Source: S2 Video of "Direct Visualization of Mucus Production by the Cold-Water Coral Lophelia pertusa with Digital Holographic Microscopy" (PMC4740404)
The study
The authors keep small living coral fragments in flow-through seawater chambers (about 7.5 °C), expose them to suspended particles, food or air, and image the polyps without stains to examine whether, when and in what form they release mucus, which is transparent and hard to see by ordinary light microscopy.

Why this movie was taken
It belongs to the food treatment, in which live Artemia salina (brine shrimp) nauplii were added near the polyps. It has one panel showing two kinds of image in turn: first light intensity, then phase. In the intensity image the polyp is opaque and dark and seawater is light. The phase image reports optical path length, so transparent material that differs from seawater in refractive index can show; lighter means a greater optical path length. The caption places the polyp's mouth area in the central part of the image. Captured at 1 frame per second with a 4x objective, stated to be shown in real time; the microscope's field is about 1.6 x 1.6 mm. No clock or scale bar is visible in the frames supplied.

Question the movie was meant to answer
After food is offered, is any transparent material detectable around the polyp's mouth area, and if so, where is it and how does it behave?

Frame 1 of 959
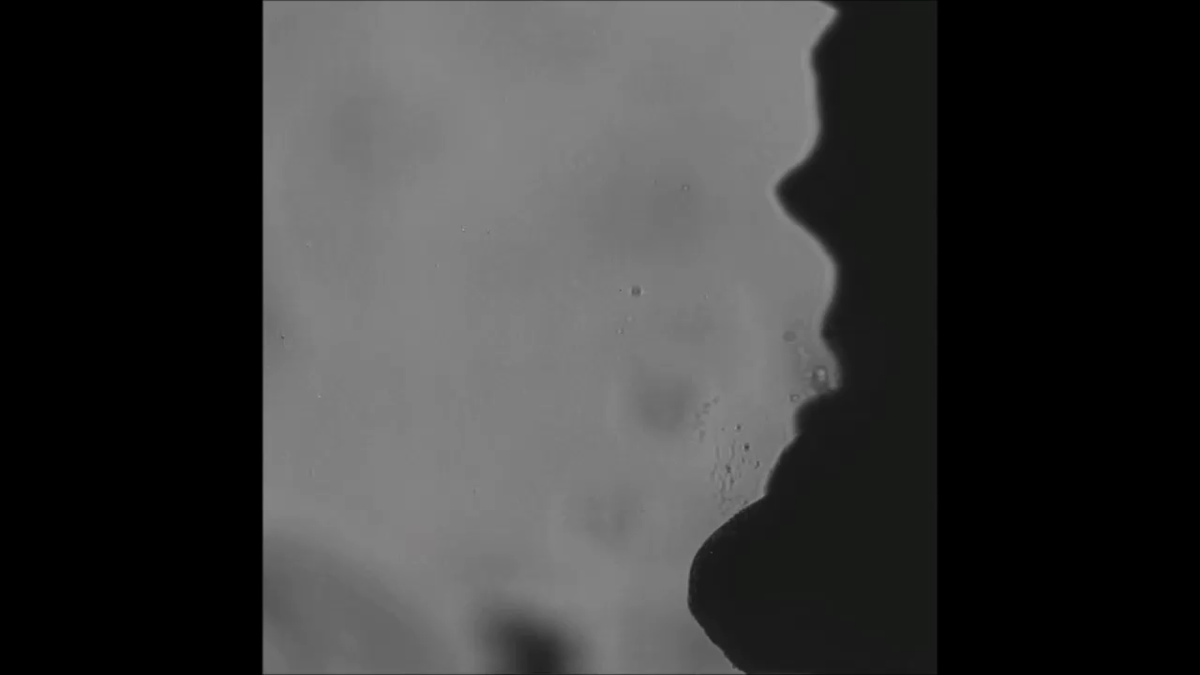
The subject is a living *Lophelia pertusa* polyp, a cold-water coral that feeds without algal symbionts. Its tentacles, armed with stinging cells, catch zooplankton and pass it to the mouth, which opens into the gastrovascular cavity. In corals generally, gland cells in the epithelium secrete mucus, a highly hydrated glycoprotein gel that can trap particles, while cilia help move it across the surface. Because the gel is mostly water, it absorbs almost no light and its refractive index is close to that of seawater. The experiment asks whether offering live *Artemia* nauplii is accompanied by such material near the mouth, which the phase image may detect better.

In this intensity image, the polyp's opaque tissue has a lobed margin, some of it probably tentacle or oral tissue, and its internal anatomy is hidden. The water beside it is not empty: specks and fine, thread-like structures cluster just off the tissue, and larger rounded particles sit in a recess of the margin. Their clustering suggests that a transparent gel, possibly mucus, holds them, but food debris or expelled gut material could look the same, and one frame cannot show whether they move together. No nauplius is identifiable; the blurred dark body nearby could be prey or another tentacle.

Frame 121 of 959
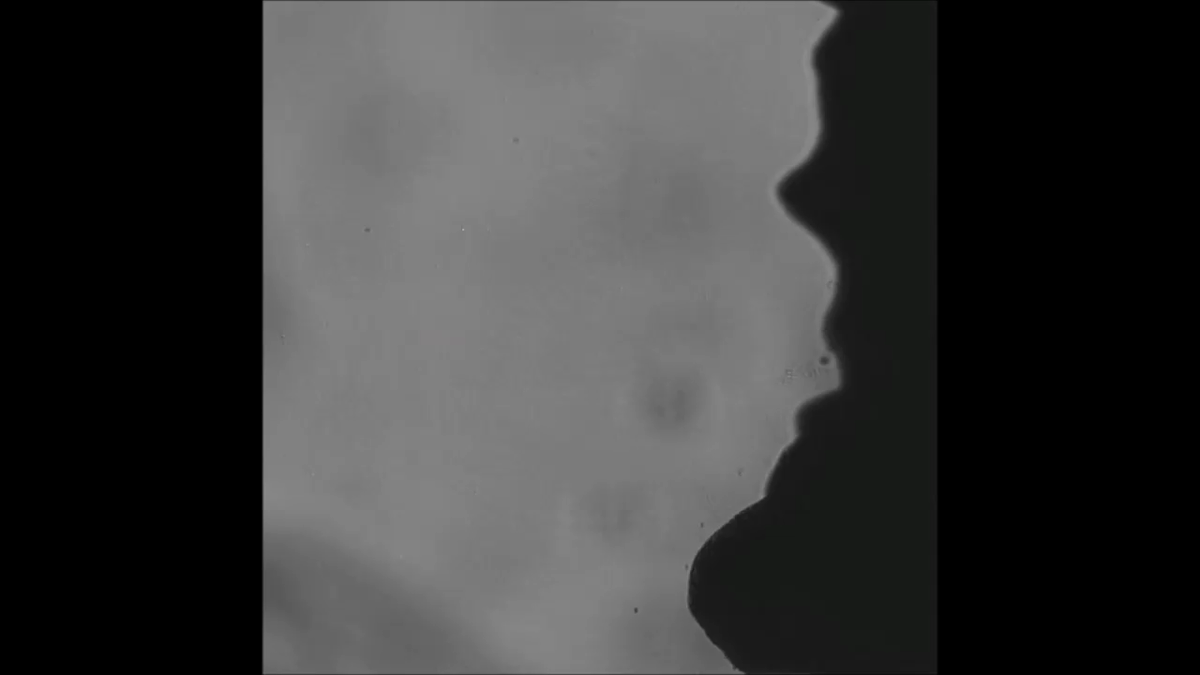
The polyp's surroundings are cleared and resupplied with particles within about four seconds while its tissue stays still: the visible margin neither contracts nor reaches out. The cluster of specks and threads beside the large lobe shifts toward that lobe, about 0.05 mm in the first second, thins and is almost gone by now, leaving a few specks strung along and beyond the lobe's edge. If a gel held that material, it was not a stationary sheet. Ciliary currents or the chamber's flow probably carried it along the surface, though most individual specks cannot be followed at one image per second. In the recess, the earlier rounded particles have been replaced by a dark particle and a faint row of granules, which could be a new mucus strand or simply passing debris.

A large, elongated body, about 0.8 mm long including its blur, is in the water for a single captured second and then absent, which makes the earlier dark shape more likely a swimming nauplius than a tentacle. The polyp shows no capture. Intensity contrast still cannot establish whether mucus is present.

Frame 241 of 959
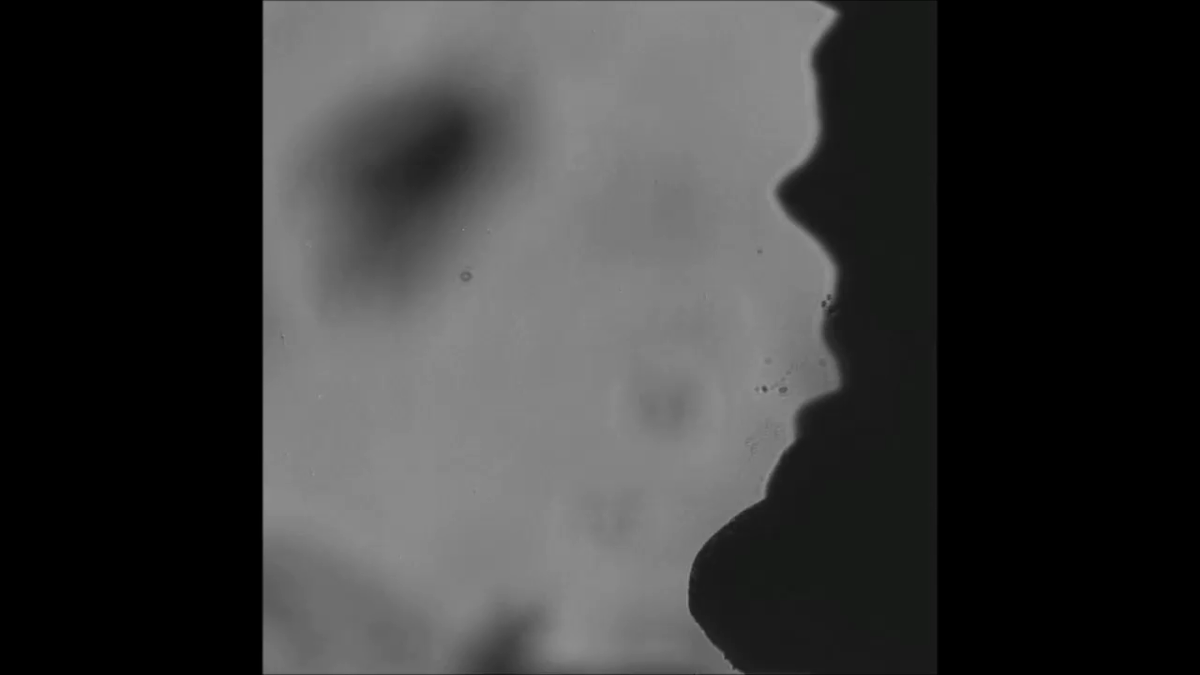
The polyp is now holding a patch of granules beside its tissue rather than losing it to the passing water. The faint row noted earlier in the recess stays recognisable as a loose group and creeps along the margin toward the large lobe, about 0.15-0.2 mm over this interval, while specks farther out are replaced from one view to the next. Such slow, collective movement strengthens the case for a mucus gel, probably moved by cilia, and weakens the idea of passing debris. Sluggish water next to the tissue could also keep loose grains together.

The dark particle in the recess barely moves at first; later, fresh dark particles gather there and a small cluster sits farther along the margin. They could be trapped from the water or released by the polyp.

A blurred elongated body arrives late, its size fitting a nauplius; another dark body near the large lobe could be prey or a tentacle. The margin stays still, and no capture is visible.

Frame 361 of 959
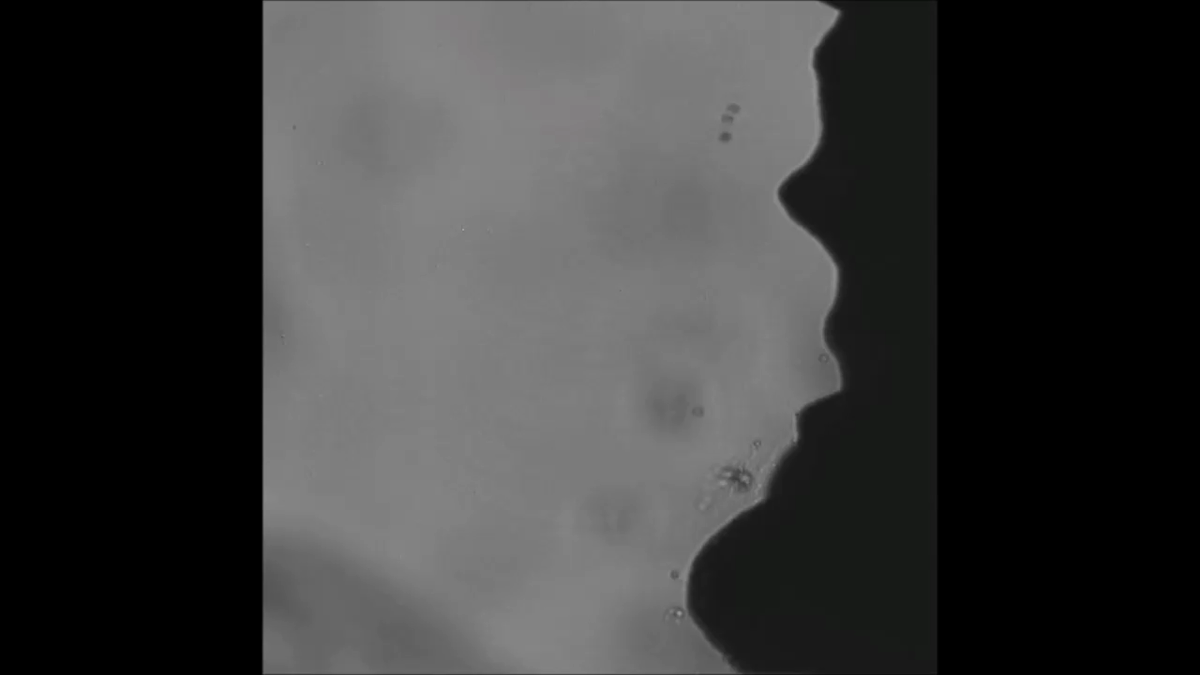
The polyp now has a bound clump travelling along its surface. The small cluster noted farther along the margin grows into a compact mass of granules, leaves the tissue, crosses the recess and reaches the base of the large lobe, about 0.5 mm away. It changes shape on the way but does not scatter, and fine threads lie between it and the tissue. Cohesion over that distance strengthens the case for a mucus gel binding particles. A pellet of gut waste would also hold together, and the frames do not settle whether the polyp expelled the mass or gathered it.

The recess particles string out ahead on a similar path, so the earlier "holding" was temporary. Granules nearest the tissue lag, which fits slow water or adhesion there; cilia or chamber flow could drive the stream.

Both blurred dark bodies are gone, consistent with swimming nauplii. The margin stays still, with no capture seen.

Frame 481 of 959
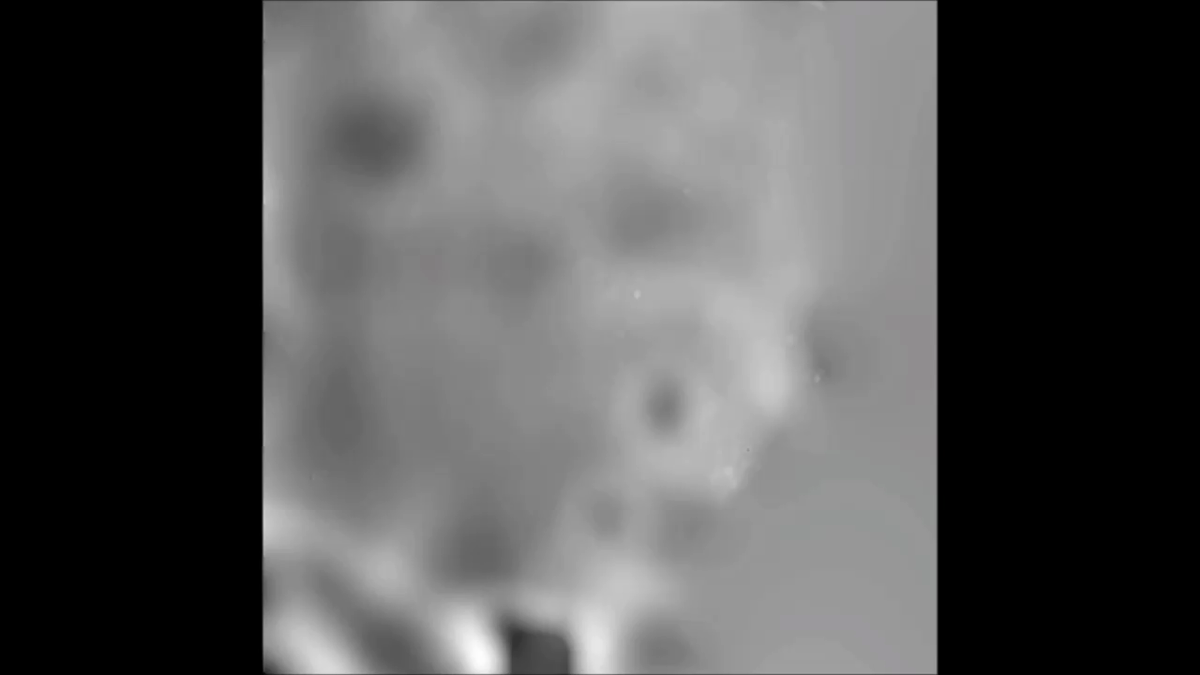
The polyp's travelling clump loses its compact core about a second after reaching the base of the large lobe. The next captured image shows only spread-out granules and short threads there; a second later these are blurred rings about 0.1 mm farther along the lobe, and then almost nothing is resolved. The clump may have come apart as its binding gave way, or its dense part may have moved on unseen; no swallowing is visible. Focus shifts over the last two captures, the upper margin sharpening while the lobe's edge blurs, so the final fading is partly optical.

The display then switches to phase and appears to start the same episode again: the granules at the lobe base and the dark body in the water match frame 1. A lighter patch, roughly 0.1 by 0.2 mm, lies in the recess and grades into a paler zone reaching the lobe base. Its longer optical path would fit hydrated mucus glycoproteins with particles embedded or adhering, but phase is unreliable beside opaque tissue, and the background is uneven elsewhere. Several dark patches in the water match blurred spots already present in the intensity view, so they are probably not mucus or prey. Whether the pale material moves with its granules is the next test.

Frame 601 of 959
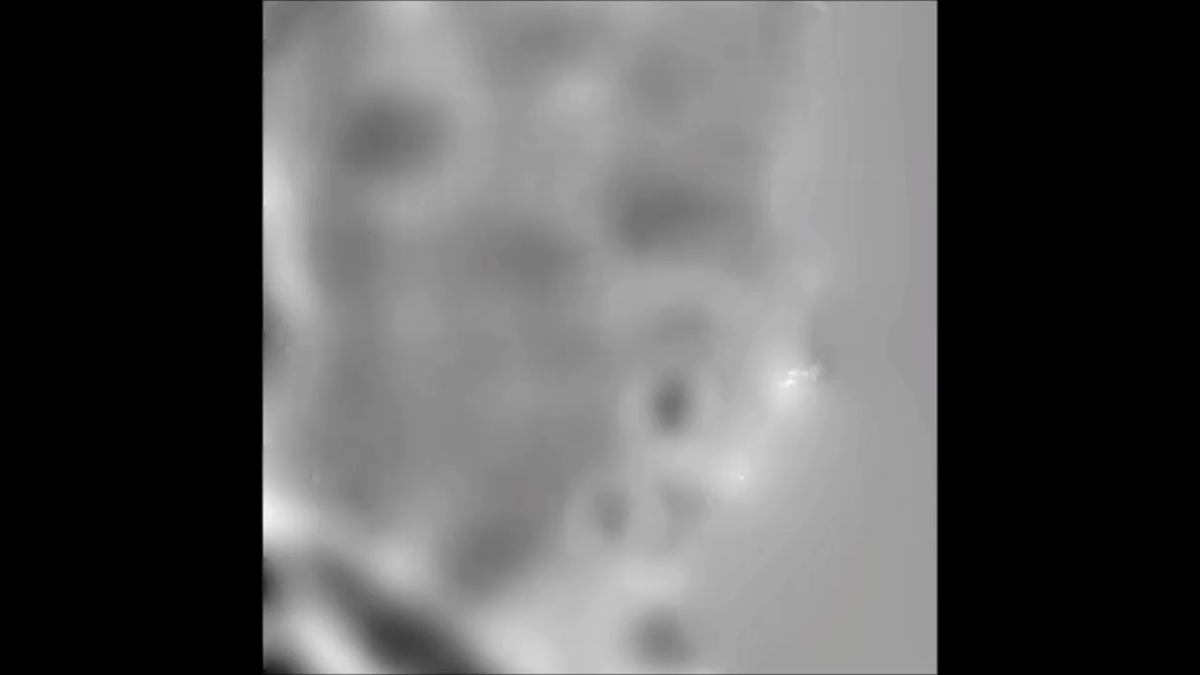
The polyp's earlier clearing is repeated in phase: the bright granules at the base of the large lobe dwindle over about four captured seconds until none stands out, as the speck cluster did in intensity. A granule row about 0.1 mm long then appears in the recess, with one bright granule near the lobe base, both matching frame 121. The row is telling because its granules barely darken the intensity image yet stand out strongly here, the reverse of the dark particle beside them. Transparent, optically dense grains like these could be condensed mucus, cells or gut material. A continuous light ribbon joins them, as a mucus strand would, although defocus could help merge them.

The pale zone stays in the recess while granules come and go, so my proposed test does not favour a gel moving with its granules. A stationary mucus layer would fit, but an edge effect fits better: the zone brightens and dims together with the phase over the opaque tissue, including in the late brightening. The large dark shape present for one captured second coincides with the elongated swimmer seen in intensity, probably a nauplius, its interior flat because phase fails across such a thick body. No capture is visible.

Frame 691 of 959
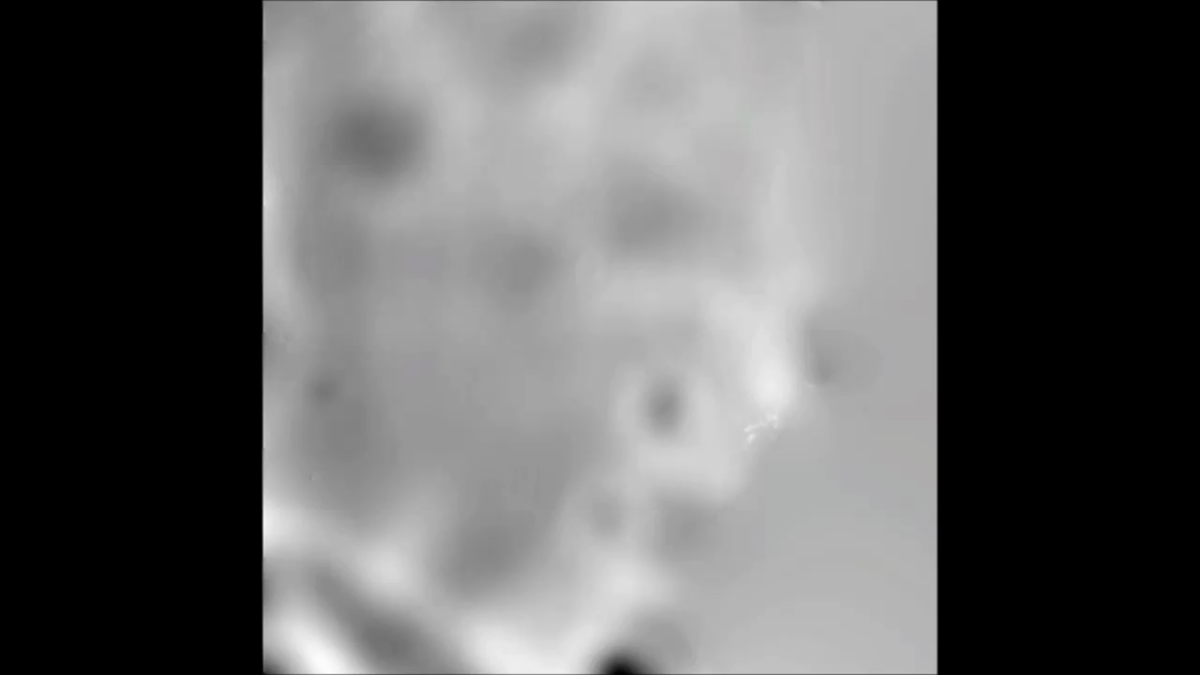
The polyp carries, or its surroundings carry, the granule cluster as one loose unit: over about three seconds it leaves the recess and moves about 0.15 mm along the margin toward the base of the large lobe, at a fairly steady 0.04-0.06 mm/s. The granules rearrange into a more splayed group but do not scatter. Phase suggests why: a light ribbon about 0.08 mm long runs between them in each captured second, across gaps where the intensity view showed only faint, separate grains. A transparent mucus strand moved by cilia or slow near-surface flow would look like this, although unresolved grains could also bridge the gaps. The single granule nearer the lobe slips on along the lobe's edge and fades there.

The pale zone does not follow. It stays in the recess and lengthens as the opaque tissue side brightens, and it was about as long at frame 481, so reconstruction explains the change better than the cluster's departure. Part of last note's halo, which spread over the opaque tissue, disappears and was probably the same error.

The cluster's path and pace match intensity from 121 to 211, so phase is replaying that episode. A dark body appears late at the lower edge of view, unidentified; no capture is visible.

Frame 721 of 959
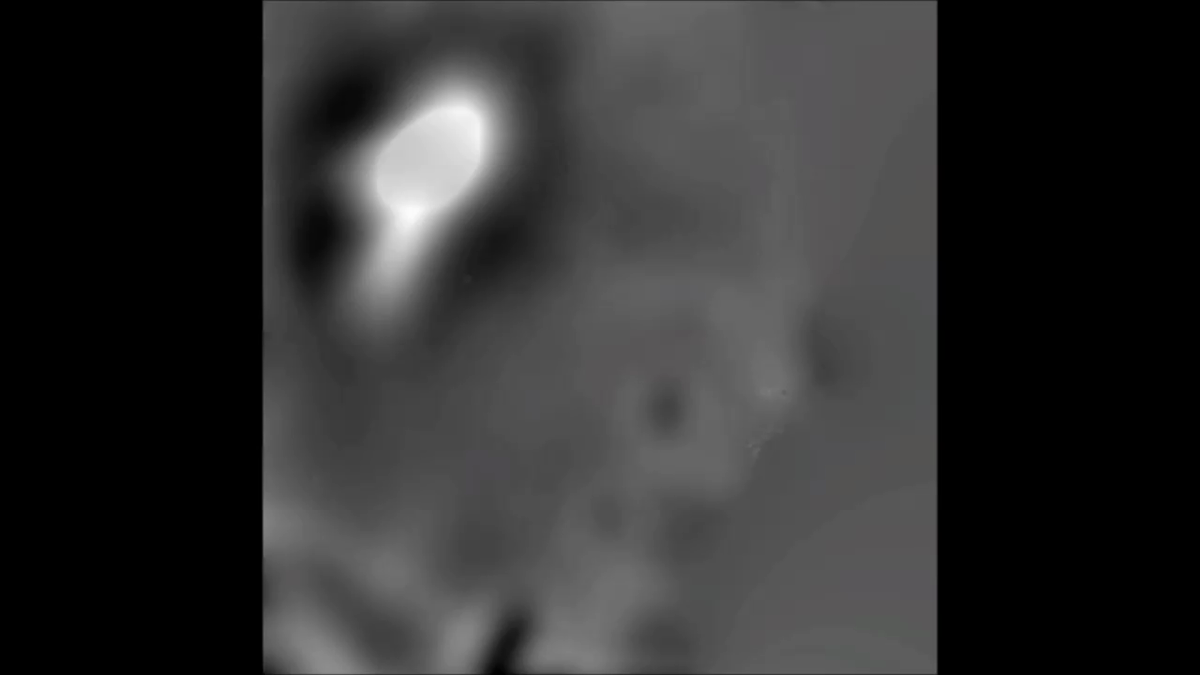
A swimming *Artemia* nauplius has probably come within reach of the polyp. A pear-shaped body about 0.6 mm long, broad at one end and tapering at the other, now lies in open water where none was a captured second before. It matches the blurred elongated body of frame 241 in place, size and timing, as a replay requires. Its flat, sharp-edged interior shows that phase fails across thick, out-of-focus prey, so this view outlines the animal but reports nothing about its density.

At the polyp's margin, the granule cluster creeps only about 0.04 mm farther toward the lobe base, still loosely grouped, while fresh granules and a dark speck gather behind it in the recess. Repeated delivery along one path fits ciliary or slow near-surface transport, with or without mucus. The pale zone persists there; its dimming along with the whole field is display rescaling around the very bright body, not mucus loss.

The dark feature at the lower edge of view has shifted and elongated to about 0.5 mm, as in the matching intensity image. It is probably a second swimmer, but the edge cuts it off. The polyp shows no capture.

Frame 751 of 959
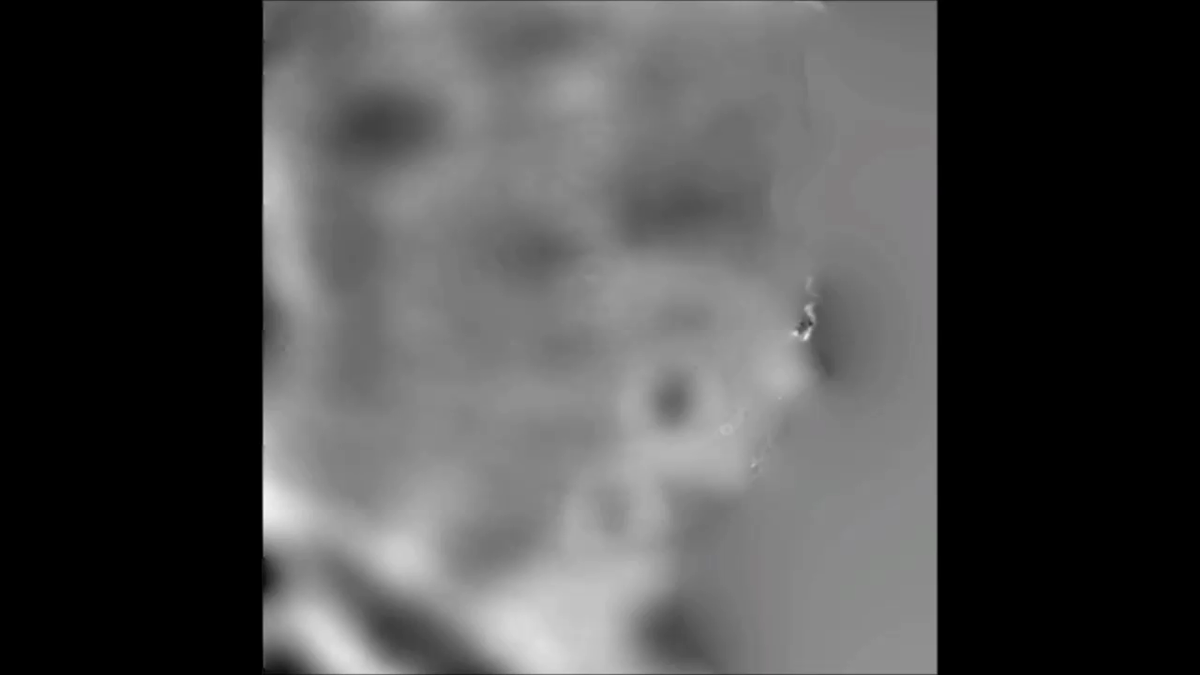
The polyp now has a compact aggregate standing clear of its margin, just beyond the recess: a chain of granules about 0.15 mm long. It did not form within this second, because the matching intensity view at 241 already had dark grains flush against the tissue there, where phase could not resolve them. Its mix of very bright and very dark grains suggests closely packed material that bends light too steeply for phase to measure reliably, so the dark grains need not be optically thinner. Mucus-bound food debris and expelled gut material both fit, and its source is not visible.

The older granules near the tissue move only about 0.05 mm toward the lobe base and look sparser. The ring-like particle farther out is the head of the string that was leaving the recess, and it covers about 0.12 mm in the same second. Transport is therefore slower close to the tissue, as expected of drag at a surface or a sticky layer.

The pale zone remains in the recess, but once the probable nauplius has left it stands out less, relative to the halo of a fixed spot, as the phase over opaque tissue darkens. That coupling favours an artefact, though it does not exclude a fixed mucus layer. The polyp shows no capture.

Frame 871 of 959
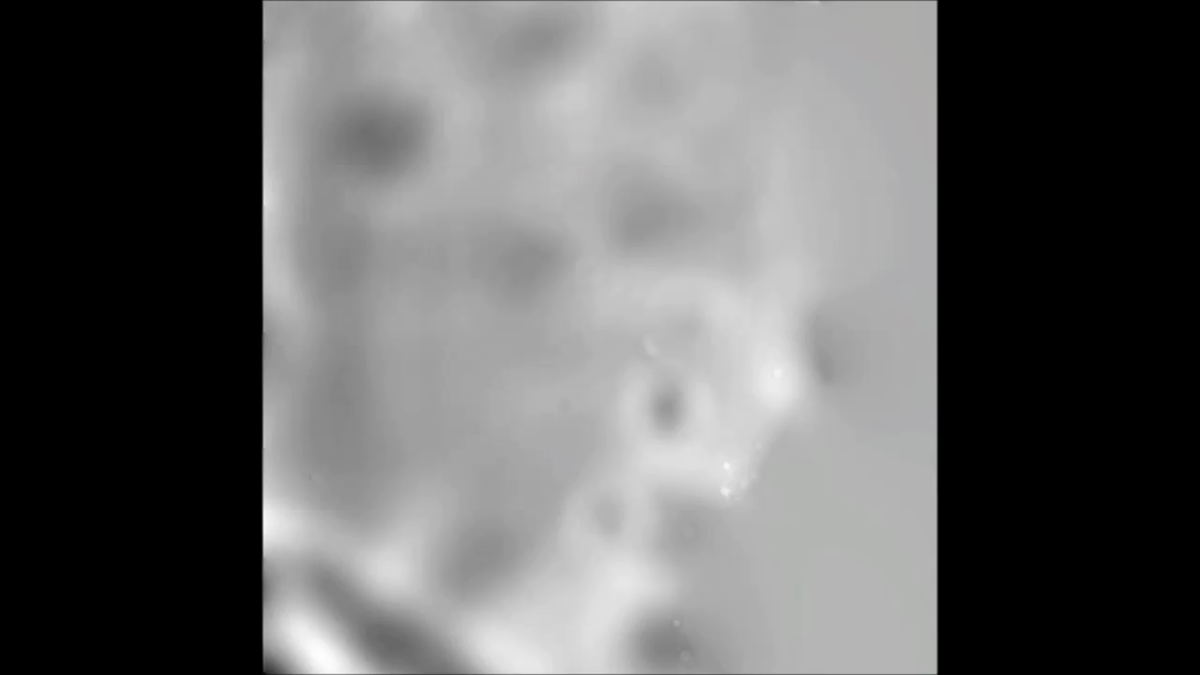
The polyp's surroundings carry the aggregate as a cohesive clump: it leaves the margin, passes through the recess and reaches the base of the large lobe, about 0.4 mm away, in about three seconds. It changes shape on the way, moves at 0.12-0.17 mm/s, fastest in the middle and slower at the base, and by the next captured second has lost its compact form, leaving a few separate bright grains. Mucus strands would explain cohesion that deforms and then gives way, but loosely bound gut material would too. The dark grains turn bright once the clump moves, confirming that they were phase errors. Route, deformation and loosening repeat the intensity sequence.

As the clump approaches, a thin light strand about 0.08 mm long lies just off the tissue beside the lobe base for one captured second, and half of it has no counterpart in intensity. It is the best candidate here for a transparent mucus thread, although it lies where phase is least reliable.

The string from the recess moves faster, up to about 0.2 mm/s, past the lobe base and on along the lower margin, so the base does not trap everything.

The pale zone stays put as the clump crosses it. Its late brightening spreads across the field, so it does not show new secretion. No prey capture is visible.

